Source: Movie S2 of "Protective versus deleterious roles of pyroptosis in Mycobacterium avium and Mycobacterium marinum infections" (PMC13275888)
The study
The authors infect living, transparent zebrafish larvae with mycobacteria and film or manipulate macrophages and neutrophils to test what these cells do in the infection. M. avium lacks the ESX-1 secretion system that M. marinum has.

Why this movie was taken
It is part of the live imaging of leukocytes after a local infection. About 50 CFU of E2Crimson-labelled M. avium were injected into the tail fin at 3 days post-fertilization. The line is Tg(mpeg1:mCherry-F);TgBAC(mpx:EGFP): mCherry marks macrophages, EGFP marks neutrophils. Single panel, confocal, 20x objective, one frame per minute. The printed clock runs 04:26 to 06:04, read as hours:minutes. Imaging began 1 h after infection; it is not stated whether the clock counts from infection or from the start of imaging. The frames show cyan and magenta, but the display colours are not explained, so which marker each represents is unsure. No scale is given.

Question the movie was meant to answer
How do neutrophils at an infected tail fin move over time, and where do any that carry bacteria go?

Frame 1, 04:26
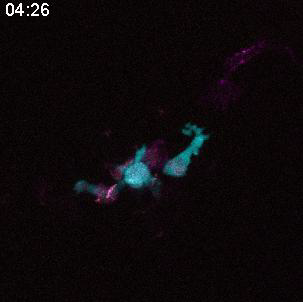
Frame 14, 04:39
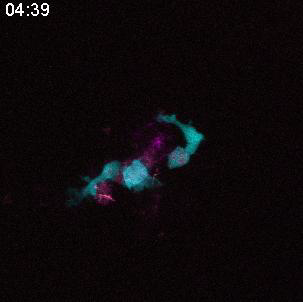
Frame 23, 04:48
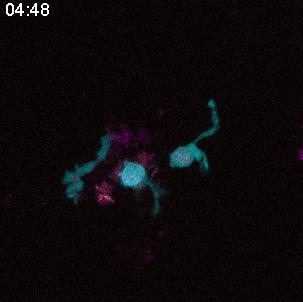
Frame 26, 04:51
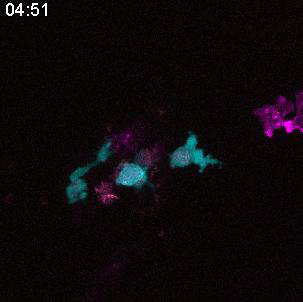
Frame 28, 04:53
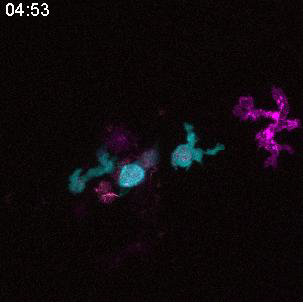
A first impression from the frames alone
Neutrophil body creeps steadily outward while its arms point almost anywhere. Seen: up to about 05:13 the arms swing over the cluster, away from it and to both sides, often reversing within minutes. The speckled body still drifts slowly away from the site, about three body widths in all. The isolated dots stay fixed, so this is cell movement, not stage drift. Known: in amoeboid crawling the body normally follows the dominant front. Inference: slow body transport may be set by something other than the visible arm, such as rear contraction, weak adhesion averaged over many fronts, or a tissue track. A bulky cargo could also damp the response to each arm.

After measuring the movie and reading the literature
Slow infected neutrophil crawls behind swinging, mostly forward arms
In one bacteria-carrying neutrophil the body moved slowly away from an infection while long arms swept from side to side, but about nine in ten arms pointed outward and body direction agreed with arm direction over 5-15 minutes, so this looks like ordinary slow crawling and the claimed mismatch between body and arms is not established.

First, what counts against the claim. The test it needs, whether body steps ignore the arms, cannot be passed with this movie. Steps after an arm correlate with it at only 0.16, but a simulated body that fully follows its arms, at this speed and noise, would score 0.14-0.35. The weak result therefore says nothing about decoupling. Where the data do have power, over 5-15 min, body heading and arm direction agree better than in any of 60 time-shifted versions (r 0.33-0.40). The refuter named by the first reader is thus partly met, although the order of arm and body stays open.

The cell is the one the authors mark as arrow 2 in Fig. 2b, an infected neutrophil said to be leaving the site. Its body does drift outward, 61 px or three body widths in 98 min, while the bacterial rosette and round neutrophil hardly move, and the authors' own track of it in Movie S4 agrees. The drift is stop-start. The arms sweep widely, but in 67 of 74 frames the longest one is in the outward half. Counting all arm tips gives 87-91% outward, with at least one inward tip in 14 of 74 frames. 'Almost anywhere' is too strong.

Some results lean the other way. Outward rate does not rise when the arm points outward. Agreement over 20-25 min is not significant. Body steps precede matching arms by 2-3 min in the second half of the record, though not in the first. No 8-step window of this cell reaches the 0.90 alignment of a fast neutrophil, which I could measure for only 8 steps. These keep a rear-driven reading possible at low probability.

The best explanation is ordinary slow crawling behind short-lived, mostly outward arms. The paper plots lower speed with more bacteria (Fig. 2g), so load may explain the slowness, but I could not measure it. Competing fronts in neutrophil-like cells and straight-moving dendritic cells with exploring arms are known, as is a rear-release defect in H. pylori-infected neutrophils. What is new is one measured cell. No independent larva was available: S1, S3 and S4 are the same recording.

A side observation matters more for the movie's own question. After it ends, this cell nearly stops and is in pieces within minutes of a macrophage's touch; the order of death and contact is unresolved. Track 14, which fits arrow 1, leaves, returns to the site, then leaves again. These are two cells in one larva and do not test the paper's counts.

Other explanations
1. Rear contraction, or a rear-release defect, sets body movement. For: body left at the end of a thin arm; outward rate not dependent on arm direction; arm-after-body lag in frames 39-76; H. pylori-infected neutrophils elongate through such a defect. Against: body and arm directions agree over 5-15 min; lag absent in frames 1-38. About 0.2; needs myosin/F-actin reporter or ROCK inhibition, not available. 
2. Tissue track. For: fairly straight path (net/path 0.85). Against: heading turns with the arms. No tissue channel. About 0.1. 
3. Stage or tissue drift: excluded to a few px. Below 0.02. 
4. Push by the second neutrophil: it touches from frame 77, after most of the drift. About 0.02. 
5. Projection (Methods: representative images are maximum projections) foreshortens arms in depth; could weaken correlations, cannot create the drift.

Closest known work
Nearest: PMC10150694 (opened, passages): HL60 neutrophil-like cells with two competing fronts retract the loser late. Same: neutrophil-type cell, competing arms. Differs: imposed channels, uninfected, cell line. 
PMC7265309 (opened, passages): in dendritic cells the MTOC goes nearly straight up a gradient while lateral protrusions explore. Same: straight body, exploring arms. Differs: cell type, pillar maze, gradient. 
PMC9630475 (opened, passages): H. pylori-infected human neutrophils orient normally but are slow and elongated with a uropod retraction defect. Same: infected, slow, long. Differs: in vitro, other bacterium, mechanism tested. 
PMC12088397 (opened, passages): model of pseudopods competing until one wins. 
PMC3413999 (opened, passages): neutrophils leaving a zebrafish wound fit diffusion better than drift; populations, sterile wound. 
PMC13275888 (source, opened, passages): same cell, slow outward movement, speed against load; no arms. 
PMC10553818, PMC5614560, PMC5863766: seen in search only. 
Left as new: an arm-versus-body measurement in one M. avium-infected neutrophil in a living larva.

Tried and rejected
Next-step correlation as a test of decoupling: rejected, power too low. Agreement of 20-25 min averages: looked good by eye, not significant. Arm-root direction: demeaned r at most 0.26, no surrogate test. Arm length versus body speed: -0.08 next, 0.23 previous. Isolated dots: too faint. Fast-cell control: two attempts failed, only frames 58-66 usable. Distance-transform body tracker jumped between cells after frame 77. S1 arm angles: neighbours merge.

